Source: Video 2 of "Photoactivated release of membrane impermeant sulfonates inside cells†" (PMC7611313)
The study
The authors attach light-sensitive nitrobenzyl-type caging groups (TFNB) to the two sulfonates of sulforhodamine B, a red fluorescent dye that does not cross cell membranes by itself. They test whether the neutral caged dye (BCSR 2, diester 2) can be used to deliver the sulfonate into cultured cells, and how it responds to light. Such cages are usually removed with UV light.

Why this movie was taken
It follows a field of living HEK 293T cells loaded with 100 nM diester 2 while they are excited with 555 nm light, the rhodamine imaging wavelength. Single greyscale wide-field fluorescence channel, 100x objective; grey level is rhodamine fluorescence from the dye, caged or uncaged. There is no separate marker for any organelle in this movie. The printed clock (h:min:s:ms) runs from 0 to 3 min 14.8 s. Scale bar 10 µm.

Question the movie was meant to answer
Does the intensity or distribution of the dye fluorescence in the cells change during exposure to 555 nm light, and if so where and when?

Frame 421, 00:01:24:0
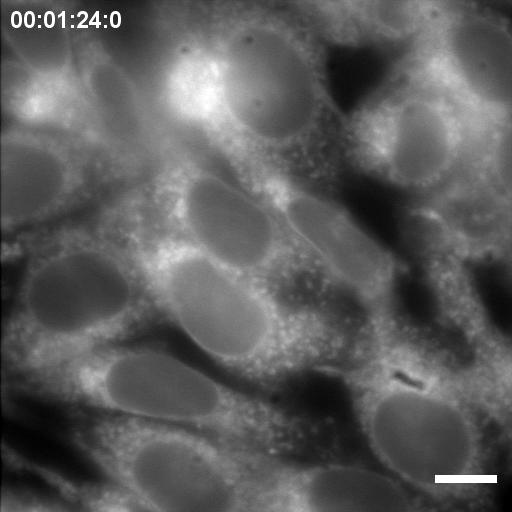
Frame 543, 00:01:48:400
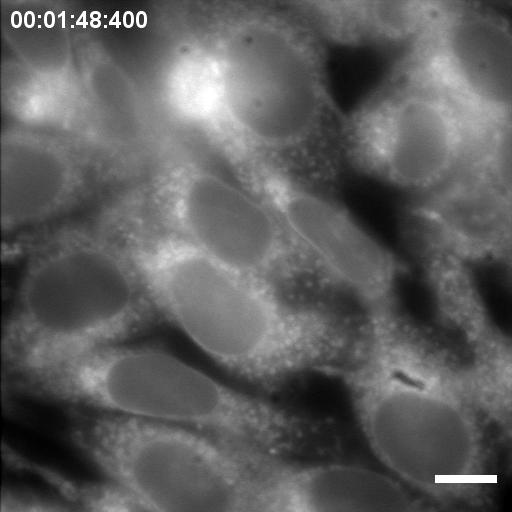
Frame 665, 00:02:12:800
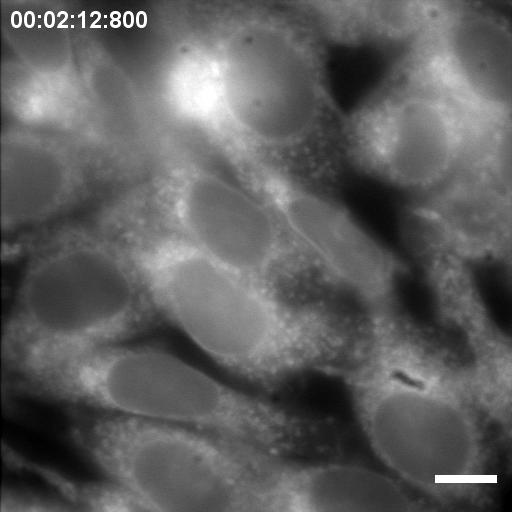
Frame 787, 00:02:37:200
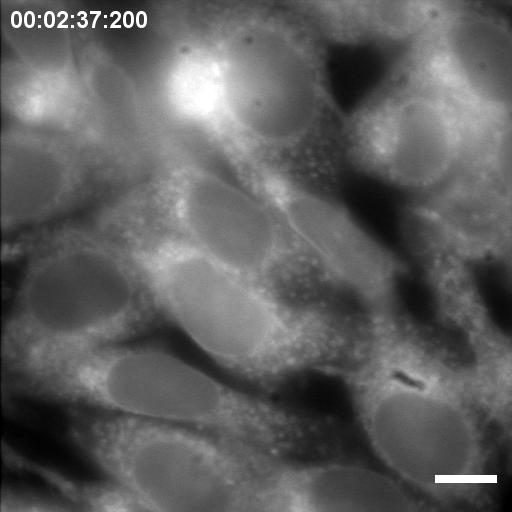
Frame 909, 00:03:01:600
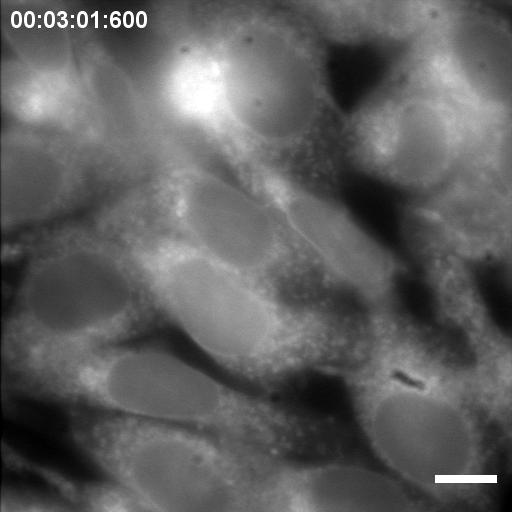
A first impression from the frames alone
Nuclear filling continues for minutes after cytoplasmic brightening has ended, so release rather than nuclear entry is probably rate-limiting. The cytoplasm is near its maximum by about 1 min 24 s, yet nuclei rise to the end while grains soften and dim. A small soluble dye should pass nuclear pores within seconds (established knowledge). The long lag therefore suggests a slow preceding step: loss of the second cage from a bright but still membrane-held mono-ester, desorption from membranes, or escape from an organelle lumen. Brightening and becoming mobile would then be two separate events (inference).

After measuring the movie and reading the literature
Nuclei keep brightening after cytoplasm levels off
In one field of cells holding a light-released red dye, the cytoplasm mostly stops brightening after about 80 to 100 seconds of yellow light, while all ten measured nuclei gain the last 15 to 24% or so of their signal over the next two minutes as the cytoplasmic grains fade.

What could not be tested comes first. No recording stops the light after much dye has been uncaged, and a wide-field image cannot separate soluble cytosolic dye from blur of bright grains. Cause is therefore inferred.

What is seen is firm for Video 2. Ten of ten nuclei brighten from 84 s to the end, by 10 to 25%, while eight of nine unsaturated cytoplasm regions have peaked by about 102 s and decline. Around nine nuclei, seven perinuclear rings fall and two rise, and grain contrast falls in all nine. Focus is held, judged by a fixed inclusion's normalised contrast, and cell-free gaps do not rise. The late gain stops at the nuclear edge in three of four nuclei profiled; in the fourth it tapers.

The lag is modest. Nuclei have 76 to 85% of their gain by 84 s and brighten from the first seconds, partly through cytoplasmic blur. 'Cytoplasmic brightening has ended' describes a net signal, which may hide soluble dye rising as grains fade.

That something before nuclear entry is slow is plausible. A similarly small dye enters most permeabilised nuclei within about 10 s, and a single-step model fits poorly. But the evidence for grains feeding nuclei is mixed. A sequential model fits well, and a no-transfer model with a decaying fast pool fits better. Nuclear gain does not follow ring loss across nine nuclei (rho -0.22) and follows grain fading only weakly (rho -0.62, p 0.08). Inter-grain pixels mostly fall, and field gain is twice field loss. Second photolysis, desorption, lumen escape and bleaching with separate production all remain open.

Repetition is partial. In Video 1 the nucleus keeps rising as upper cytoplasm flattens, yet three other regions of that cell still rise. Video 3 reaches no plateau; two of five pairs favour the nucleus. Video 4 cannot be measured.

The source paper already plots the divergence: in Fig. 5C the nucleus rises to 5 min while cytosol peaks and falls. Its authors explain redistribution by sulforhodamine dissociating from mitochondria upon uncaging, using the monocaged compound's similar localisation and a slower second uncaging in the cuvette. Fig. S2 confirms mitochondrial staining in this cell line. What is left is the Video 2 counts, the grain peak, and an unproved rate-limiting step.

Verdict: real, largely in the source paper, mechanism undecided. Stopping the light at about 60 s with sparse confocal sampling would decide whether the slow step needs light.

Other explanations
These are the alternatives to staged transfer (about 0.45).
1. Bleaching or loss of a fast grain-bound pool plus slow, separate production of soluble dye, no transfer. For: best fit, gain twice loss, no ring-by-ring match. Against: the paper's dissociation chemistry, and the weak link with grain fading. About 0.3.
2. Slow dark desorption or escape from a lumen, a sub-form of staged transfer rather than an addition to it. The paper's no-light cell had only about 10 s of prior light, so does not test it. About 0.15 of the 0.45; the rest is second photolysis or undecided.
3. Slow nuclear pore entry. Against: small-dye kinetics and prompt early rise, though the early nuclear signal includes cytoplasmic blur and Alexa 488 is a different dye in permeabilised cells. About 0.05.
4. Blur, drift, lamp or display scaling. Against: flat gaps, constant normalised inclusion contrast, nuclei rising while 7 of 9 rings fall. For: nuclear traces carry a large term proportional to cytoplasm (coefficients 0.5-0.9), the inclusion's absolute contrast falls, and the gain edge at C is gradual. Could explain part of the early rise and of G, whose ring also rises. About 0.05 for the late rise overall.
5. Photodamage or mitochondrial permeability change. No marker, untested. About 0.15.

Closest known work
PMC7611313 (source, opened): nearest. Same dye, same nucleus-cytosol divergence in Fig. 5C, same dissociation explanation. Left as new: counts and timing in Video 2 (10 nuclei), the grain peak before the fade, and the unproved rate-limiting inference.
PMC13014241 (opened, passages): two-step photocleavage of doubly caged xanthenes prolongs activation; different dyes, no organelle release.
PMC10242765 (opened, passages): mitochondrial photocages; added DNP redistributes Rho123 to cytoplasm and nucleus by depolarisation, and photoreleased DNP lowers mitochondrial Rho123. BCSR 2 staining is FCCP-insensitive, so the mechanism differs.
PMC12867411 (opened, passages): Alexa 488 nuclear entry in permeabilised cells, most lines complete within 10 s; no uncaging.
PMC5819948, PMC12590141 (search results only, not opened): mitochondria-specific uncaging of lipids.

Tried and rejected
Dark-interval test, Video 3 end to Video 4 start: same cells, but focus and illumination differ (r 0.91, structured residual), not usable.
Inter-grain cytosol test: wide-field blur prevents a clean answer; result leans against a visible soluble rise (4 of 6 fall).
Nucleus-by-nucleus transfer test: mean ring loss gives no correlation (rho -0.22, p 0.58, n 9); grain fading gives a weak one (rho -0.62, p 0.08). Rings are drawn by eye and overlap neighbouring cells.
Regression with grain integral instead of a linear time term (one extra regressor): better in 6 of 9 nuclei, worse in 3 (A, B, D).
Per-nucleus biexponential and sequential fits were degenerate; the first joint fit failed and was replaced by bounded fits. Some coefficients there are also degenerate (one-step model, cytoplasm).
Dose scaling between Videos 1 and 2: one cell, unknown intensities, not decisive.
Corrected from my first draft: grain loss is 31-37% of peak, not 20-35%; grain-integral count is 6 of 9, not 7; late edges are sharp at 3 of the 4 nuclei profiled; Video 1 repeats only in part.

